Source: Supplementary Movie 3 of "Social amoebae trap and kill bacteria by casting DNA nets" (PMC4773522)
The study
The authors take cells from the multicellular migrating slug, which includes phagocytic Sentinel (S) cells, and test how these cells deal with bacteria and whether they release extracellular DNA.

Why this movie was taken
To follow bacteria in the presence of slug cells. Live Klebsiella pneumoniae expressing GFP (green) were mixed with disaggregated slug cells. Propidium iodide (PI, red) does not cross intact membranes; it stains extracellular DNA and dead bacteria. The top panel is transmitted light with green and red overlaid; the bottom panel is the red channel alone, same field. The methods give one image every 5 min at 22 °C; the printed clock runs from 110 to 360 min. Scale bar 10 µm. The slug strain is not stated for this movie. A white arrowhead in the first frame points at a large round cell; the matching figure uses an arrowhead for an S cell, but the supplement says an arrowhead in the movie marks a single bacterium, so its use may vary.

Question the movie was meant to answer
What happens to the GFP and PI signals of bacteria over time, and where, relative to the slug cells?

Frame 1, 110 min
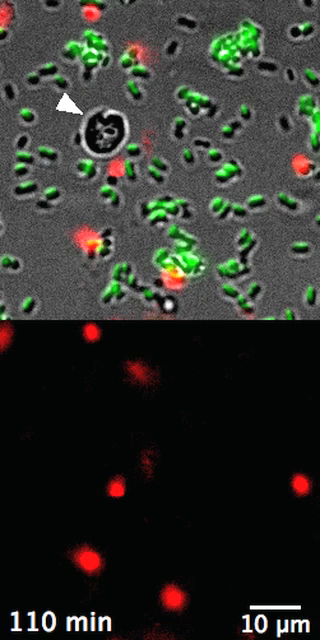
This is a killing assay between a social amoeba's immune-like cells and live bacteria. In the slug, most cells have stopped feeding, while a small set of phagocytic Sentinel cells still takes up bacteria and toxins and is shed as the slug migrates. Phagocytosis kills inside the cell; the test here is whether bacteria also die outside it, near released DNA, as in the extracellular traps of neutrophils. An intact Klebsiella keeps its GFP and excludes PI; one whose envelope fails should lose GFP and admit PI to its DNA.

At 110 min most rods, single or clumped, still hold GFP and show no PI, so their membranes are probably intact. Some rods already lack visible GFP without PI, perhaps from weak expression or focus rather than death. The arrowed amoeba, about 8 µm across, is rounded and vacuolated, excludes PI and contains no evident GFP bacteria; its S-cell identity is plausible but unproven. PI marks several patches of about 3–5 µm, larger than one rod, some compact and some diffuse. One lies close to the amoeba, others against bacterial clusters. These patches could be released DNA, dead-cell remnants or dead bacteria; their origin predates this frame.

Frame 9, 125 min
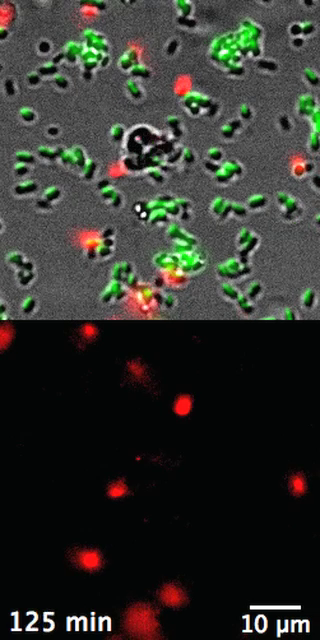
The arrowed amoeba is alive and probing its surroundings. By 120 min it has stretched from a sphere into a polarized wedge, probably by actin-driven protrusion, and by 125 min it has contracted again a few micrometres away, irregular and crowded by bacteria, with no bulk PI entry. GFP rods now overlap its outline, which could mean early phagocytosis or bacteria simply lying above or below it.

Its margin touches the PI patch beside it, which stays in place but reshapes slightly, while the fainter patch nearby becomes a few weak streaks where the cell now lies; the cell may have displaced or dispersed that DNA.

Extracellular PI also rises elsewhere. A broad, diffuse patch builds by 120 min around a bacterial cluster, and a compact 3–4 µm body appears beside another between 120 and 125 min. Release from a cell, bacterial lysis or drift could each explain these. Most rods still keep GFP, so contact with PI-stained material has not yet caused widespread loss.

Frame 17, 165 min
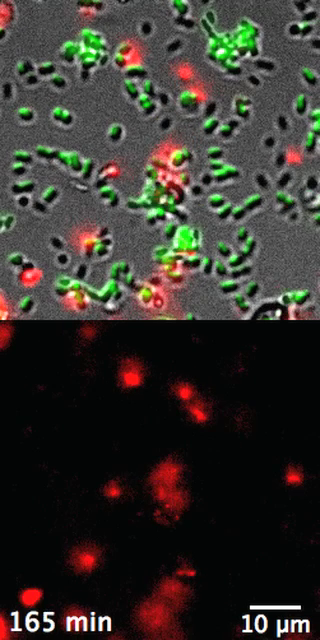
Amoebae crawl among bacteria here and PI-stained DNA collects on them, the strongest sign yet of a cell-linked source. At 130 min the central amoeba, or more than one, spreads several arms; one reaches a compact PI patch, which has two lobes by 145, through reshaping by the cell or lysis of a rod beside it. By 140 min two amoebae lie together, one with PI puncta, the other beside a bright patch over rods. At 145 that patch has gone and a PI cloud about 9 by 7 µm covers the first cell's position. Part of the cloud is therefore probably the same DNA, pulled or pushed about 8 µm; but PI summed over both cells rises by about a third, so some is newly exposed, by release, bacterial lysis or death of one cell. At 150 two vacuolated cells sit just below the cloud.

One amoeba then moves off. The other probably stays: a granular body crowded with GFP rods and dotted with PI puncta occupies its place at 160–165. The puncta may be DNA of bacteria dying in phagosomes. Many rods within the cloud keep GFP, so contact has not killed them quickly. New PI bodies also appear away from this pair.

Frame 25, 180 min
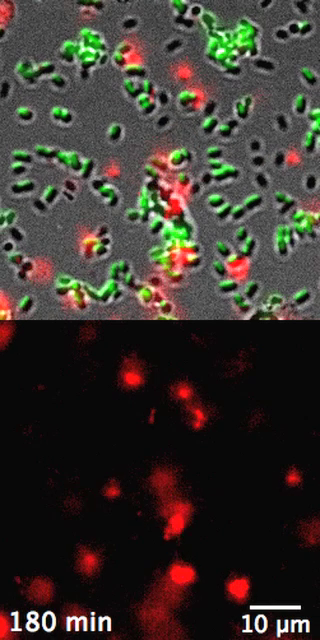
Bacteria probably break open here. Among rods right of the central group, one rod with patchy GFP at 165 min is replaced at 170 by a rod-sized PI spot, which swells to about 4 µm by 175 and then holds. Below the bright GFP clump, a rod-shaped PI streak about 3 µm long at 165 goes through the same change, filling out to 4–5 µm by 175. The sequence suggests envelope failure and a spilled, decondensing chromosome, with GFP loss at the first site. No amoeba touches that spot, though one lies about 8 µm away at the edge of the field, so some compact PI bodies need not be amoeba DNA; a diffusible killing factor, brief earlier contact or spontaneous lysis are all possible. Neighbouring rods keep GFP.

A compact body at lower left turns diffuse by 180 min, as if its DNA is loosening.

The central amoeba is alive: granular, with PI puncta, it reshapes and stretches toward the GFP clump by 180 as PI concentrates along it. GFP rods stay bright over it for 20 min; a vegetative cell was seen to extinguish an ingested Klebsiella in 3.5 min [PMC8545105], so many of these rods may be stuck outside. The isolated rod arrowed at 170 stays GFP-positive and PI-free.

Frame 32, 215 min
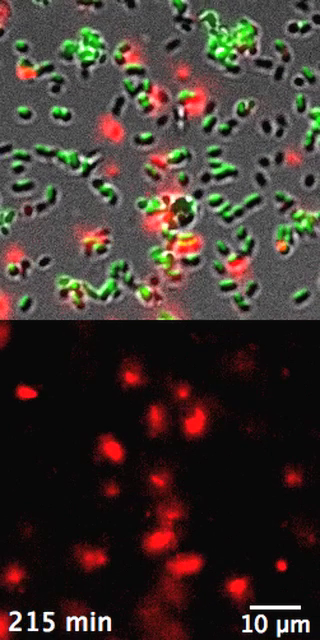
Individual bacteria now probably lose their envelopes one at a time, some well away from any visible amoeba. The clearest is the isolated rod arrowed at 170 min. Its GFP fades between about 190 and 200 min, faint PI appears at 200, and by 205 a bright body about 5 µm long replaces it. That order fits loss of cytoplasmic contents, then rapid spilling of the chromosome. The central amoeba is now about 15 µm away, so a diffusible factor is plausible, although the lytic activity against Klebsiella in D. discoideum extracts works only near pH 2 [PMC7886984]. Earlier contact is a real alternative: the rod lies where the first amoeba crawled, and was first seen at that cell's margin at 125 min. Spontaneous lysis also remains possible.

The same small-spot-to-larger-body progression occurs among GFP rods above the central group by 185 min, and at upper left between 210 and 215. At lower left a compact spot enlarges while the diffuse patch beside it fades, perhaps by dispersal or nuclease digestion.

Over the central amoeba, PI rises by about a quarter between 190 and 195, forming a mass 6–8 µm wide, so some DNA is probably newly released or exposed there. By 205 the cell has rounded up beside this mass, largely unstained itself, so it probably survives. Most rods still keep GFP.

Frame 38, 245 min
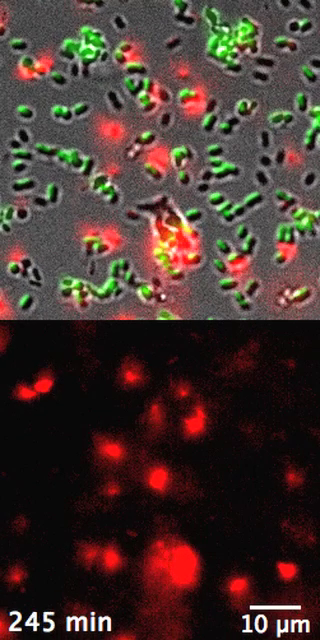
The central amoeba is working directly within DNA and bacteria, and gathers DNA around or inside itself. After spreading over the neighbouring PI mass by 225 min, it keeps changing shape, so it is probably still alive. The compact mass loosens into a granular, cell-shaped signal with puncta by 235 min, suggesting DNA is being remodelled or internalised. The cell then stretches toward the PI-coated rods below. Between 240 and 245, separate patches give way to one intense body about 6 by 8 µm at its lower end, overlapping GFP rods. PI summed over the area hardly changes in that step, so gathering of DNA already present is likelier than a new release, though the brightest parts saturate. PI now overlies so much of the cell that failure of its own membrane is a real alternative, weakening my earlier reading that it survives unstained.

Elsewhere, single bacteria probably keep lysing. Just above the amoeba, a rod-sized PI spot becomes a round body of about 4 µm by 225 min, then holds; in a small cluster to its left PI roughly doubles in area between 215 and 220, and at upper left a new spot fills out between 230 and 235. Collapse is quick, while the spilled DNA persists. Most GFP rods remain PI-free.

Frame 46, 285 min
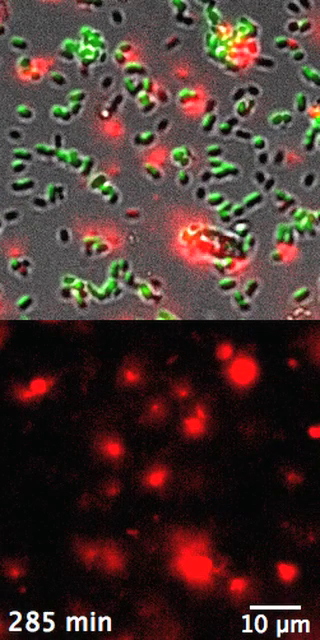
The central amoeba is probably alive and dragging or carrying DNA with it, which weakens the membrane-failure alternative from my last note. It stretches down and left at 260 min, up and left at 265, rounds by 270, then reaches right by 285. Its dark leading parts stay largely PI-free while the PI mass shifts with its body; a ruptured cell should flood with PI and stop crawling. The many GFP rods overlapping it at 245–250 dwindle to a few, consistent with killing in phagosomes or extracellular DNA, acid quenching of GFP, or simple displacement.

A faster event strikes the GFP-bright clump at upper right. PI appears there between 250 and 260 min, becomes a round body about 6 µm wide by 265, then holds; a smaller one joins it by 280, and local GFP weakens. Several bacteria probably lysed together, although a hidden dying amoeba could contribute. The other bright clump remains PI-free, so killing is still local.

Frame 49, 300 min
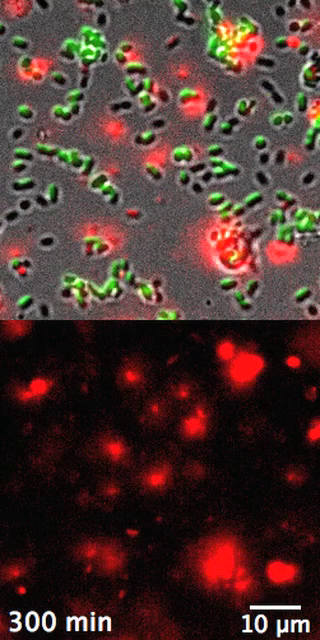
The central amoeba keeps hauling DNA along as it crawls, and it gathers more. It rounds up by 290 min, shifts roughly 5 µm to the right by 300, and the main PI mass moves with it. The PI body at its lower right, which has lain in place since a single rod probably lysed there at 170 min, touches this mass by 290, merges with it by 295 and is reduced to weak lobes by 300. DNA left by one dead bacterium thus persists for two hours before an amoeba sweeps it up. PI granules now sit among vacuole-like outlines, so some DNA may be in phagosomes, but DNA stuck to the surface would look similar. Its renewed rounding leaves viability less certain than its crawling suggested.

Just to its right, a PI body widens from about 4 to 6 µm within five minutes, then holds. A GFP rod touching it is no longer evident, consistent with another bacterium lysing and adding its DNA.

In the upper-right clump, the PI body gains a lobe between 295 and 300, so lysis there probably continues, while a faint spot beyond it becomes bright and compact by 295. The other GFP clump still excludes PI.

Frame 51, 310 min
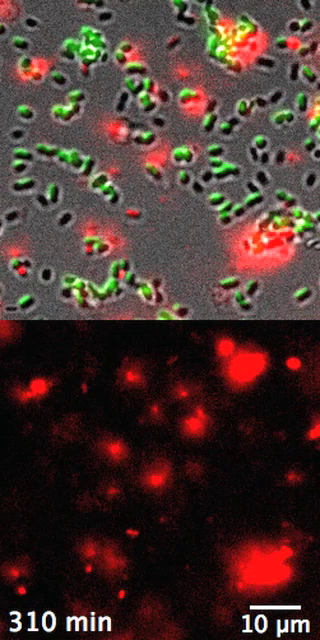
The central amoeba is probably still alive and sweeping up extracellular DNA, which weakens the doubt I raised when it rounded up. By 305 min it has stretched into an elongated body about 14 µm long that reaches the PI body on its right, which I attributed to a lysed bacterium. By 310 min the two PI masses are one, about 11 by 8 µm. The rear of the mass has advanced about 7 µm while its front stays where the right-hand body lay, and its bright area is close to the sum of the two. That fits the cell drawing its load onto this body rather than releasing new DNA, and little bright PI stays where the load had been, so most DNA adheres to the cell or is engulfed instead of staying anchored to the substrate. PI now covers so much of the cell that its outline is unclear, so late membrane failure remains possible.

A PI lobe also pushes into the neighbouring GFP clump, bringing DNA against live bacteria; many there still keep GFP. In the chain at lower left, a small PI spot brightens steadily, probably another rod beginning to fail. The large upper-right PI body mostly holds, and the other bright clump still excludes PI.

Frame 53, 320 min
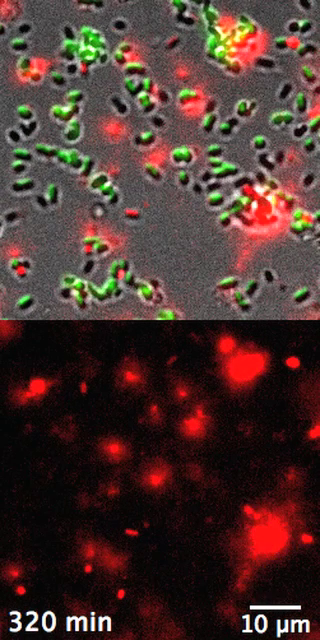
The central amoeba, or the DNA-laden body I take it to be, pushes into the neighbouring clump of bacteria, bringing its DNA with it but not cleanly. The PI mass moves nearly 7 µm into the clump, about half of it by 315 min, and compacts from a broad oval to a rounder body about 9 µm across. Behind it a faint PI tail stretches by 315 and persists at 320. That is probably DNA pulled out while partly stuck to the substrate, or a stained trailing cell edge, so my last note underplayed anchoring. Directed movement still favours a living cell, but PI hides its membrane.

At the contact zone, a rod-sized PI spot appears on the mass's upper edge at 315 and lengthens by 320, while another appears to its right among GFP rods. These probably mark bacteria losing their envelopes, though shed DNA is possible. Fewer GFP rods remain there, through death, uptake or displacement.

Elsewhere, a rod below the other GFP clump gains PI gradually and stays rod-sized, as if its envelope leaks without bursting; the large upper-right body holds.

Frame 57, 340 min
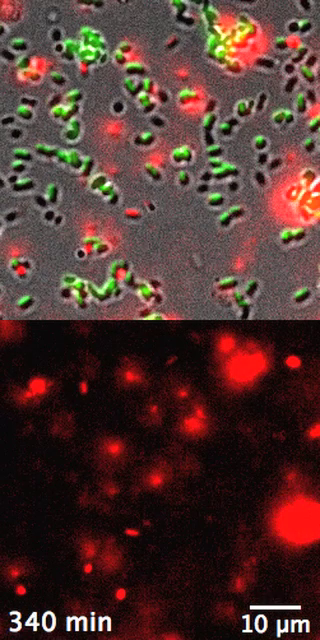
The central amoeba, or the DNA-laden body I take it to be, probably goes on collecting dying bacteria and their DNA. Beside it, a rod-sized PI spot among GFP rods swells to about 4 µm by 325 min, the same pattern I read earlier as a lysing bacterium spilling its chromosome. The PI mass then shifts some 6 µm toward it, mostly after 330 min, and the two are one broad body by 340, now partly outside the field. The small PI lobes on the mass's upper edge are absorbed too. Several GFP rods overlap the body, where vacuole-like outlines suggest uptake, though rods stuck to its surface would look similar.

The PI tail stays joined until 335 min, then remains as faint, separate fragments. That favours DNA left on the substrate over a stained trailing cell edge. Movement still suggests life, but dense PI hides the membrane.

Elsewhere, one small lower-left spot grows slightly and a diffuse patch above centre fades, perhaps by dispersal or digestion; most GFP rods persist.

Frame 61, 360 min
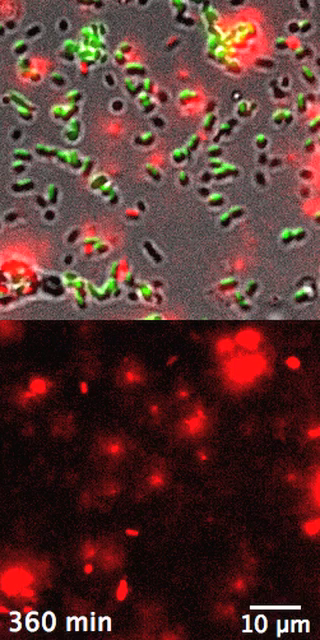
A second amoeba probably begins handling dead bacteria and DNA. It enters beside the lower-left PI spots by 345 min, and by 350–355 rod-sized PI bodies lie in or on it, as expected if it gathers PI-positive bacteria or engulfs them. By 360 it stretches toward the GFP chain, its vacuolated front largely PI-free, while an intense PI mass about 7 µm wide forms behind. It may have dragged this DNA in, collected it or released it; the PI-free front argues against wholesale membrane failure.

The first DNA-laden body mostly leaves the field by 345, so its fate stays unresolved.

Lysis probably continues without a visible amoeba: the upper-right clump gains another PI lobe by 350 that grows through 360, a chain spot elongates late, and a small new spot at 345 persists without swelling.

Most GFP rods, including the other clump, still exclude PI. Killing therefore remains local and piecemeal, and the source of much of the DNA remains unproven.

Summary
Slug amoebae and bacteria share a field in which PI reports DNA no longer shielded by an intact membrane. At 110 min most rods hold GFP, but several PI patches already exist, so their origin was not filmed. At 140–145 min a PI cloud forms over crawling amoebae, partly from a patch they displace and partly new; more PI appears over the central cell at 195. From 170 min single rods probably lyse: a rod-sized PI spot appears and often swells to 4–5 µm within minutes, and in the clearest cases GFP is lost. From 250 min one clump gains large PI bodies and loses about 15% of its GFP by 360. Meanwhile a probably living amoeba loaded with DNA crawls and merges PI masses, including DNA of a rod that lysed two hours earlier, and mostly leaves the field by 345. A second, with a PI-free front, gathers PI bodies by 360. Killing stays piecemeal, and most GFP rods still exclude PI.

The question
Partly answered. Across the field, the GFP area grows by about a quarter to 190 min, then falls by about a quarter by 360; the PI area grows about fourfold and levels off after about 265. Bleaching, bacteria entering or leaving and display saturation limit these totals. The isolated arrowed rod loses GFP from 190 and bursts into PI at 205, about 15 µm from the central amoeba, but it lies where an amoeba crawled at 110–125 min, so earlier contact is not excluded. PI gathers in and around amoebae, yet also appears far from any visible one. Many rods touching PI keep GFP, so contact alone does not kill quickly; in biofilms PI can also coat intact bacteria [PMC6482146]. The movie cannot separate amoeba from bacterial DNA, or phagosomal from surface-bound rods. With no amoeba-free control, it does not show that slug cells or their DNA cause the killing. The authors' later review reports that Sentinel cells release mainly mitochondrial DNA without immediate death [PMC4937021].

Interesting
Bacteria may die in two ways. Many PI spots swell within 5–10 min, resembling explosive lysis, which Pseudomonas undergoes through its own prophage enzyme [PMC4834629]. But a rod below the field centre, exposed about 245 min as the amoeba shifts away, brightens over an hour and stays rod-shaped; another below the upper-left clump does so from 300 min. Some envelopes may burst while others slowly leak. Moderately confident; test with faster imaging and an envelope dye.

Amoebae seem to haul DNA as they crawl: the rear of the main PI mass advances about 7 µm between 300 and 310 min, later leaving fragments. In a companion movie of slug cells with no evident bacteria, a moving cluster likewise drags a PI mass and leaves strands. Movement is fairly certain, uptake is not; test with a phagosome marker and DNase.

Two dense clumps fare differently. The upper-right one lyses progressively, while the upper-left one keeps its GFP. A hidden amoeba, damage spreading between neighbours or a protective matrix could explain this; test with z-stacks, capsule mutants and amoeba-free controls.

